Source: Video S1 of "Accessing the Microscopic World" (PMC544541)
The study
This is not an experiment but a Community Page about the Microscope Imaging Station at the Exploratorium, a science museum in San Francisco, where visitors operate research-grade microscopes to view living specimens.

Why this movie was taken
It is a showcase of time-lapse clips collected at the station, edited together. The paper does not list the clips or their order. Specimens it mentions at the station include zebrafish embryos, sea urchin embryos, the roundworm C. elegans, amoebas and human blood cells; which of these appear is not stated. The last usable frame is labelled "Red blood cells"; the first has no label. The station uses transmitted light, reflected light and fluorescence, and some of its worms and zebrafish carry green fluorescent protein in chosen cells; the lighting, stain or genotype of each clip is not given, nor is the meaning of its colours. Playback speed, time interval, magnification and scale are not given and may differ between clips. Many stored frames are duplicates.

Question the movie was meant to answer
There is no experimental question; for each clip, what is visible, and what moves or changes over time?

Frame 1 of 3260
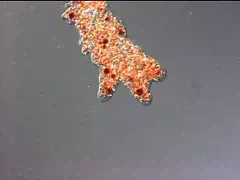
This unlabelled clip appears to show a single large, free-living amoeba, probably of the *Amoeba proteus* or *Chaos* type, with its body organised for crawling. Its front end is split into three blunt lobopodia, and each tip carries a clear rim, the hyaline cap, from which granules are excluded. Behind the caps the cytoplasm is packed with refractile granules and crystals. The larger dark, round bodies scattered through it are probably food vacuoles holding digested prey, though one still frame cannot rule out other inclusions.

In amoebae of this kind, fluid endoplasm streams forward through a tube of stiffer, actin-rich ectoplasm. It gels into new wall at the tip, while actomyosin contracts and the gel liquefies toward the rear. Whether the main force is pressure from the rear or contraction at the front has long been debated.

Nothing is being perturbed here; the clip simply lets us watch how the cell chooses and fills its pseudopodia. At this moment no lobe clearly dominates: granules and dark inclusions have entered all three, so they share one continuous cytoplasm. The ragged, folded margin farther back suggests membrane left slack by retraction, which would put the rear beyond the field, but direction and flow need later frames.

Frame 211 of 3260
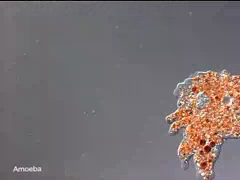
The amoeba, now named by its label, repeatedly changes direction by switching which pseudopodium receives its cytoplasm. It first pushed one front lobe ahead while a side lobe thinned into a narrow, pale process. As the cell advanced, its tail came into view: a clear, wrinkled knob, the uroid, confirming the rear suggested earlier. New clear-capped lobes then opened on the flank near this old tail. Dark inclusions moved into the new arm as the former front shrank to ragged tags, so this is a near-reversal of flow. Now inclusions cluster in another lobe, beside smaller projections that may be advancing or merely retraction tags.

Probably the cortex weakens locally, pressurised endoplasm enters there, and older lobes contract and liquefy to supply it. The trigger is unknown. The round clear vacuole near the tail is probably the contractile vacuole, which expels water the cell takes in by osmosis: it shrinks to a little over half its diameter (about frames 25 to 73), then slowly enlarges again, as partial emptying and refilling would look. A change of depth could contribute. The larger, pale, lumpy inclusion remains unidentified.

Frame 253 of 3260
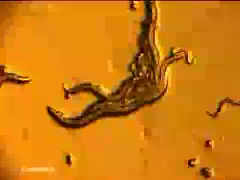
In the amoeba's last moments on view, cytoplasm was still pouring into the lower lobe: its dark inclusions moved toward the tip and the lobe broadened, so this lobe, rather than the small side projections, was the active front.

The film then turns to *C. elegans*, a muscular animal that moves by bending its whole body. Several worms lie pressed lengthwise together, and their different widths suggest adults and younger larvae. The free end of one large worm swings, while a thin worm at the edge bends more sharply and reaches farther into view. In this species, motor neurons excite muscle on one side while inhibiting the other, bending a pressurised body inside an elastic cuticle.

The clumping may reflect capillary adhesion in a thin water film, shared food or social aggregation; this brief glimpse cannot say which. The scattered small, dark bodies could be eggs, but compression blurs them too much to tell.

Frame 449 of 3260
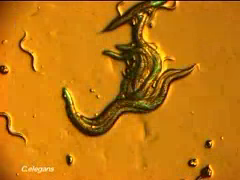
The clump is dynamic: adult-sized worms join it while those inside keep sliding and bending. One large worm crawls in blunt end first, passing bends along its body, and tucks that end among the others; its tapered tail follows, drawn toward the far end of the clump. A second arrives from the opposite side, also blunt end first, but does not stop there. It slides along the clump's lower edge until its bright-tipped head emerges beyond it, then settles against the long free end while its pointed tail still trails at the place it entered. The deep hook that forms there is therefore two worms curving together.

This repeated joining makes social aggregation more plausible, although the second worm shows that joining can mean gliding along neighbours. In other work, many wild strains with low NPR-1 receptor activity cluster on food, driven partly by oxygen and pheromone sensing, whereas the standard N2 strain feeds mostly alone. The strain here is unknown, and capillary adhesion could still hold arrivals.

Thin larvae mostly undulate past on their own. A bright mid-body patch travels with the first arrival, so it belongs to that worm; a GFP reporter is possible but unconfirmed. The dark bodies stay put, so they could still be eggs or debris.

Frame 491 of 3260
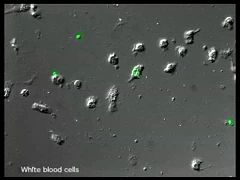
The worms were still reshuffling as their clip faded: the hooked free end opened outward, and two blunt ends projecting from the clump's side were no longer exposed, so their owners probably slid back among the others.

The film then turns to white blood cells, spread singly over a surface. Several are polarised: one carries a narrow tail, probably the uroid of a crawling leukocyte, and others are elongated, while many remain compact and rounded. In neutrophils and monocytes, actin polymerisation extends the front while myosin II contracts the rear, but one view of this clip cannot show who is moving. Their granular texture suggests phagocytes, though relief contrast alone cannot identify the type.

The fluorescent signal is particulate: one compact spot lies free, another touches a cell's edge, and the tailed cell holds several patches. Fluorescent targets being captured and engulfed would fit, but so would selectively stained cells or fragments. Later frames should show whether cells take up the free spots.

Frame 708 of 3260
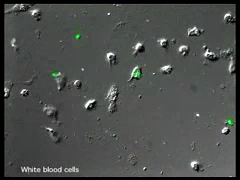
Leukocytes are actively crawling, which settles the earlier uncertainty, and one of them probably captures a fluorescent target. The cell beside the bright patch moves over it until the patch is covered; the signal then lies within the cell, dims to a faint haze and is gone by about frame 541. The free spot and the signal at the field's edge stay bright throughout, so a general loss of fluorescence is unlikely. Phagocytosis would fit, perhaps with quenching in an acidifying phagosome, but a target carried out of focus would look similar.

Other cells enter, change between rounded and elongated, crowd against neighbours and separate. Movers trail a tapered tail behind a broader front, consistent with actin-driven protrusion ahead and myosin II contraction behind. No shared destination is obvious, so chemotaxis is not demonstrated. A few granular cells barely move and may be damaged or firmly adherent. The fluorescent, tailed cell stays near one spot while the specks within it rearrange, as mobile granules or phagosomes might. The free spot is never taken up.

From about frame 597 the same footage runs backward: cells retrace their paths, now often tail first, and the fluorescent patch reappears. This is playback, not reversed migration or release of a target.

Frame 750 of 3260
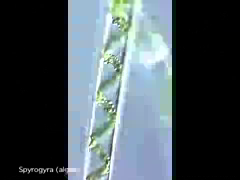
The leukocyte footage is still running backward as it fades, so its changes have to be read in reverse. In true order, the cell that later covers the fluorescent patch starts clear of it, with the patch resting against a small separate body, and then closes in until their edges meet. That approach supports the suggested capture, although one encounter cannot show that the cell was attracted. Likewise, a forked cell withdraws two arms and rounds up, the tailed cell lengthens its tail, and two lower neighbours part; such quick remodelling is expected of crawling leukocytes. The free spot disappears only in the fade, with no cell beside it, so it says nothing about uptake.

The film then turns to *Spirogyra*, a filamentous green alga. One ribbon-like chloroplast winds helically just inside the cylindrical wall: its near, granular turns are sharp and its far turns blurred. In this genus the ribbon lies in a thin cytoplasmic layer around a large vacuole, spreading chlorophyll near light and dissolved carbon dioxide. The bright grains are probably starch, perhaps around pyrenoids. The ribbon keeps its coils; the brightening is exposure, not a photosynthetic response.

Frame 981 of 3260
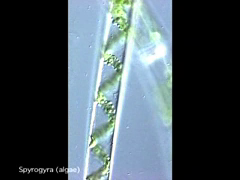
The *Spirogyra* cell keeps its chloroplast anchored while the thin cytoplasm around it stays mobile. Every turn of the ribbon, and the grains along it, hold their place, but tiny colourless particles just inside the wall, in the clear gaps between turns, change position and grouping. In this genus, small organelles and granules travel through the peripheral cytoplasm, largely by myosin-driven movement along actin, which mixes a cell whose large vacuole would otherwise make diffusion slow. Streaming is therefore probable here, but no particle can be followed along a track, so Brownian jiggling could contribute.

Specks in the surrounding water also shift, either drifting debris or bacteria. Behind, a second, out-of-focus filament shows a bright cross-band with chloroplast on both sides, probably the end wall between two neighbouring cells. Neither filament visibly grows, divides or bends.

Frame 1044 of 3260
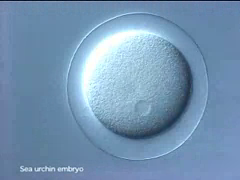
The sea urchin egg in this new clip has been fertilised and is moving a nucleus inward before its first division. It is still a single cell, inside a fertilisation envelope that is already fully raised. In sea urchins, cortical granules release their contents after sperm entry, lifting and hardening this coat as a lasting block to extra sperm.

The nucleus, a smooth disc that excludes the yolk granules, appears first as a faint patch near the egg's edge and then travels toward the centre, while the egg's outline stays put. It is probably the female pronucleus being carried toward the sperm's centrosome, or the newly fused zygote nucleus being centred. In other work, dynein and sperm-aster microtubules drive these movements. Only one nucleus is distinguishable and no aster is clear, so the two stages cannot be separated; egg rotation could also contribute.

*Spirogyra* ended without visible change.

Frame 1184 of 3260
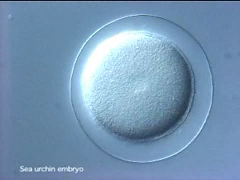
The fertilised egg finishes centring its nucleus and then enters a slower phase, while a new coat becomes visible around the cell. The nuclear disc moves quickly to near the middle and stays there. Its crisp outline then softens into a pale, yolk-poor, somewhat elongated patch, which finally shrinks to a small, irregular streak. Pronuclear fusion followed by preparation for mitosis, with nuclear envelope breakdown and microtubules excluding yolk, would fit. A nucleus slipping out of focus would look similar, and no spindle poles or chromosomes can be resolved.

Meanwhile a thin, clear rim separates from the egg surface and becomes distinct, well inside the fertilisation envelope. This is probably the hyaline layer, built in sea urchins from hyalin released by cortical granules, which later helps hold the blastomeres together. Its appearance suggests an early stage after fertilisation, favouring the female pronucleus as the body seen migrating. No cleavage furrow has formed, so the embryo is still one cell.

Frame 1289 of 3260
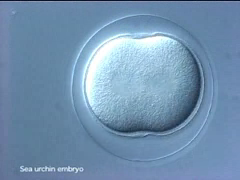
The zygote has passed through mitosis and is now starting its first cleavage. A yolk-poor patch becomes clear again at the centre, lengthens along one axis, then resolves into two pale areas with granules aligned radially around them. These are probably the spindle poles and their growing asters, whose microtubules exclude yolk, which strengthens the earlier suggestion of mitosis over simple loss of focus, although a focus shift early on affects the comparison. The chromosomes themselves remain unresolved.

The cell stays round through this slow phase, then quickly lengthens along the same axis and indents on opposite sides, midway between the asters. In sea urchins, microtubule signals activate RhoA at the equator, where an actin and myosin II ring contracts; this places the cut between the two chromosome sets.

The hyaline layer stands out more distinctly, with a wider clear space beneath it, and puckers over the furrow, supporting its identification as a flexible coat attached to the cell. The outer envelope does not indent. Division is not yet complete.

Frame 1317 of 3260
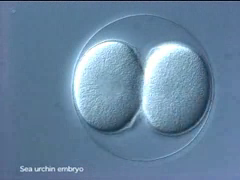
The zygote completes its first cleavage, becoming two blastomeres of about equal size. The furrow cuts inward from opposite sides until a continuous boundary crosses the middle, consistent with the actin and myosin II ring constricting while new membrane is added. This takes far less time on screen than the preceding mitotic phase. A thin intercellular bridge could still persist, because final abscission cannot be resolved.

As they separate, the daughters move apart along the spindle axis until their outer sides lie close to the fertilisation envelope, which keeps its shape. Each becomes oval, longer across that axis, perhaps because the envelope limits further spreading.

The hyaline layer does not follow the furrow all the way in; it lifts into folds and spans the lower cleft, supporting its role as a shared coat around both cells. The left blastomere keeps a yolk-poor centre, probably its aster and re-forming nucleus. The other's centre is less distinct, perhaps because of focus, and neither shows a crisp nuclear outline.

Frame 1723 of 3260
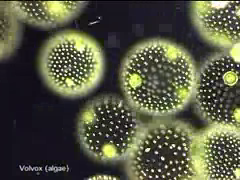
The sea urchin embryo runs a second cell cycle and becomes four blastomeres. The left cell rebuilds a crisp nucleus, supporting the earlier guess, and the two daughters settle flatter against each other. That nucleus then blurs into a pale patch, as expected if its envelope breaks down for mitosis. Each cell appears to split across its long axis, placing the new cuts roughly perpendicular to the first, as when spindles align with cell length. Folded strands, probably hyaline layer, still bridge the centre.

The film then turns to *Volvox*, a colonial green alga. Small somatic cells dot each sphere, while fewer, larger bodies are gonidia or developing daughters; one sits inside a clear ring, perhaps an embryo in its vesicle. Several colonies enter and pass close to or over one another, while one hardly moves. Somatic flagella normally drive swimming, but are unresolved here, and drift could contribute. Wider cell spacing in some colonies probably reflects more secreted matrix, hence greater age.

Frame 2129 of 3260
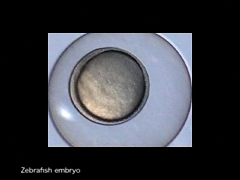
The zebrafish embryo in this new clip cleaves into a blastula, then spreads its cells over the yolk, the movement called epiboly. It lies with the animal pole down. At first a small number of large blastomeres bulge from the smooth yolk cell; they become smaller and more numerous until they form a high, granular mound. In zebrafish these divisions spare the yolk. The mound then flattens, the yolk bulges into it, and the margin climbs tens of degrees past the equator, with a thickened rim on the way that is probably the germ ring. Finally a thin layer surrounds the yolk in view, so epiboly is complete or nearly so, although a last opening could face away.

In other work, deep cells intercalate radially to thin the blastoderm, while the yolk syncytial layer, using microtubules and an actomyosin band, helps pull the enveloping layer over the yolk. The layer is thicker on one side, perhaps the forming axis or only a tilted view.

Earlier, *Volvox* colonies moved independently: the one with the ringed body crossed the field beside a nearly stationary neighbour, and another turned as it travelled, so its gonidia circled within its outline. *Volvox* rotates as it swims [PMC5070036], so both favour flagellar swimming over uniform drift.

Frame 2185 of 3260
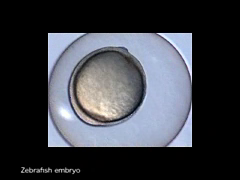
The zebrafish embryo now shows a head-to-tail axis, which places it at about the end of gastrulation, near the bud stage. For most of this interval the cell layer stays an almost even band around the yolk. Then two opposite regions quickly stand out: a small, abrupt bump near the former vegetal pole, probably the tail bud, and a broader, smoother thickening toward the former animal pole, probably the head rudiment. The longer arc of tissue joining them on one side would be the dorsal axis, while the layer opposite looks thinner.

In other work, cells converge toward the dorsal midline and intercalate there, narrowing and lengthening the axis, while the tail bud forms where the blastoderm margin closes over the yolk. Such movements probably built these regions, but their sudden appearance, with shifting yolk texture, suggests the embryo also rolled into profile. The bud supports completed epiboly; the earlier uneven thickness remains ambiguous. No somites or eyes are distinguishable yet.

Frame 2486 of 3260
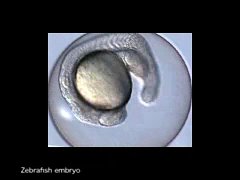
The zebrafish embryo builds its body segments, head and tail, passing from bud stage to roughly a one-day form. An oval optic primordium appears in the swelling head, and block-like somites form along the longer arc, confirming both the head and the dorsal axis proposed earlier. More blocks then appear toward the tail, and late in the interval they look chevron-shaped, as maturing muscle segments do. In other work, a segmentation clock in the presomitic mesoderm, read against FGF and Wnt gradients, times each new boundary.

The tail bud first advances around the yolk, then lifts free and lengthens into a tail, probably through continued cell supply and rearrangement. Beneath the trunk, the yolk narrows into a yolk extension while the main ball becomes smaller; this is chiefly reshaping, though some yolk may be consumed. A small oval behind the eye is probably the ear vesicle.

Late on, the whole body shifts and its tail uncurls. Early muscle twitches would fit, but passive rolling could contribute.

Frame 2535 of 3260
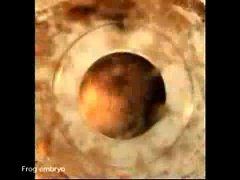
The zebrafish clip ends with no further development visible, and the film turns to a frog embryo, still almost spherical and lying inside a wide clear capsule. The capsule's sharp outer ring is probably a boundary of the jelly coat, which in frogs is added in the oviduct, helps sperm fertilise the egg and then cushions and protects the embryo. The vitelline envelope normally lies much closer to the cell surface and is not distinguishable here.

Much of the surface is dark, as expected from the melanin that frog eggs pack into the cortex of their animal half. A paler, blurred sector at the lower edge may be yolky vegetal surface, but side lighting also brightens one flank, so the animal-vegetal axis remains uncertain.

No furrow or cell boundary is clear. The embryo could be uncleaved, or a blastula whose cells are too small to resolve in this compressed view. Nothing visibly moves yet; furrows or shifting pigment would settle the stage.

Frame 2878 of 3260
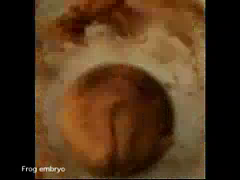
The frog embryo cleaves into a fine-celled blastula, covers its surface with pigmented ectoderm, and has probably begun neurulation, folding dorsal ectoderm to make the brain and spinal cord. Once the view sharpens, borders divide the dark half into large polygonal blastomeres. These give way to ever smaller dark spots until cells can no longer be resolved, as expected when cleavage halves cells without growth and leaves pigment at their outer faces. Meanwhile the dark area spreads across the paler sector, which was probably yolky vegetal surface. In frogs, radial intercalation thins and spreads the animal tissue during epiboly [PMC4865533]; shifting side light could exaggerate the change. A separate pale lump at the edge, with a strand leading into the jelly, is attached material.

After a smooth phase that probably includes gastrulation, a dark, curved pit appears, deepens and narrows into a long slit beside raised ridges, probably the neural groove between folds drawing together. In frogs, convergent extension narrows the plate while apical constriction helps bend it. A closing blastopore could also be dark and slit-like, but the long flanking ridges favour neural folds; their fusion is not seen.

The embryo also widens within its capsule by roughly a quarter, perhaps through fluid uptake or flattening.

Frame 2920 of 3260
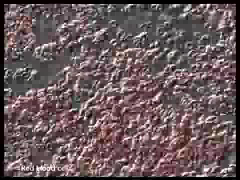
The red blood cells in this new clip lie crowded in a thin layer, many touching or overlapping in broad clusters with cell-free channels between them. Where they are sparser, several show a raised rim around a central dip, as expected of biconcave discs. In mammals, a spectrin-actin skeleton beneath the membrane helps maintain that flexible shape, and its large surface for its volume aids gas exchange and passage through capillaries. The tint is strongest in the crowded patches, which would fit haemoglobin absorbing through overlapping cells, although the optics could contribute.

Some cells line up in short, ridge-like rows, possibly rouleaux, in which plasma proteins such as fibrinogen promote face-to-face stacking; simple crowding could look similar. Clusters and recognisable single cells hold their places as the clip brightens, so neither flow nor aggregation is shown yet.

The frog clip ended without showing neural fold closure.

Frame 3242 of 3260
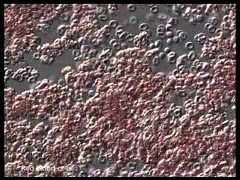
The red blood cells shift within their crowded layer while much of its framework stays put. A small cluster on one side and the edge of the large mass hold their places, but the cells between rearrange: a cell-free pocket inside the mass fills and later partly reopens, a new gap appears along its lower part, and loose cells in the channel change positions. Mature mammalian red cells lack the machinery to crawl, so these movements are probably passive, driven by settling, small currents and jostling, with adhesion holding some cells. The fixed clusters argue against uniform flow.

The loose cells now show clear ring-like profiles, supporting biconcave discs, and blurred ones lie at another depth. Many crowded cells overlap rather than forming long coin-like stacks, which weakens the earlier rouleaux suggestion. Tint remains strongest in dense regions, still consistent with haemoglobin. One smooth, dimple-free body beside the mass may be a sphered red cell or another cell type. No progressive aggregation is evident.

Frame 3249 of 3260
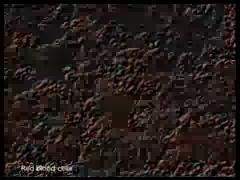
The red blood cells show no further change that can be trusted as the clip fades out. The small cluster beside the large mass, the mass's upper edge and the cell-free channel between them are still where they were, so the crowded layer keeps its overall arrangement over this very short interval.

The flat patches inside the mass are compression in a dimming picture, so they are not evidence of lysis, newly opened gaps or a change in haemoglobin. Single discs can no longer be followed, which leaves the smooth, dimple-free body unidentified. The clip therefore ends with passive shifting within a mostly stable layer as the best reading: neither sustained flow nor progressive stacking into rouleaux was shown, and whether adhesion or simple crowding holds the dense clusters together remains open.

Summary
The reel shows nine living systems at unknown speeds, so times are frame numbers. An amoeba (1 to about 223) crawled by sending cytoplasm into successive lobes, nearly reversing direction, while its probable contractile vacuole shrank and refilled. *C. elegans* (about 241–457) bent, slid and joined a clump. White blood cells (about 487–715) crawled as polarised cells, and one probably captured a fluorescent target; from about 597 this footage runs backward. *Spirogyra* (about 745–991) held its spiral chloroplast still while small particles shifted around it.

A sea urchin zygote (about 1021–1537) centred a nucleus, formed what were probably mitotic asters, began furrowing by 1289, reached two cells by 1317 and four by about 1495. *Volvox* colonies (about 1567–1897) moved and turned independently, probably by flagella. A zebrafish embryo (about 1927–2491) cleaved, spread its cells over the yolk by 2129, showed a body axis by 2185 and had somites and a free tail by 2486. A frog embryo (about 2521–2881) cleaved into fine cells, became covered by pigmented ectoderm and probably began neural folding. Red blood cells (about 2911–3249) shifted passively within a crowded layer.

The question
The movie answers this partly. Visible structure and large movements are clear: amoeboid flow, worm bending and joining, leukocyte crawling, urchin cleavage, zebrafish cleavage, epiboly and body formation, and early frog cleavage. *Spirogyra* streaming (981), the drive for *Volvox* movement (1567–1897), leukocyte uptake (493–541), frog neurulation (about 2840–2878) and red cell rearrangement (3242) are less certain, because small parts are unresolved or drift, focus or lighting could contribute. Rates and sizes cannot be given without time or scale. Because the leukocyte clip reverses, cells returning to their starting places and the patch reappearing are not biology, and by 3249 fading and compression hide individual red cells. Molecular mechanisms, the identity of the fluorescent signal and responses to controlled stimuli are not shown.

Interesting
First, the amoeba opened new lobes beside its old tail (by 211). Its rear cortex may stay able to weaken and accept flow, so polarity would be readily reversible. The reversal is clear; the cause is a guess. Imaging labelled actin and myosin II while locally relaxing the cortex would test it.

Second, a leukocyte covered a fluorescent patch whose signal then faded to background (493–541) while two other signals stayed bright. This could be phagocytosis with quenching in an acidifying phagosome. The covering and fading are clear, uptake is moderately likely and quenching is a guess. Focal sections, targets carrying a pH-insensitive dye beside a pH-sensitive one, and an actin inhibitor would separate uptake, quenching and loss of focus.

Third, the urchin's probable hyaline layer puckered over the furrow (1289), then spanned a cleft instead of following it inward (1317). It may tether blastomeres while letting their membranes ingress separately. The folding is clear, the identity likely and the mechanical role uncertain. Labelling hyalin, then removing the layer with calcium-free seawater or blocking it with anti-hyalin antibodies, would show whether the blastomeres separate; because low calcium also weakens direct cell contacts, the antibody test would be the more specific one.

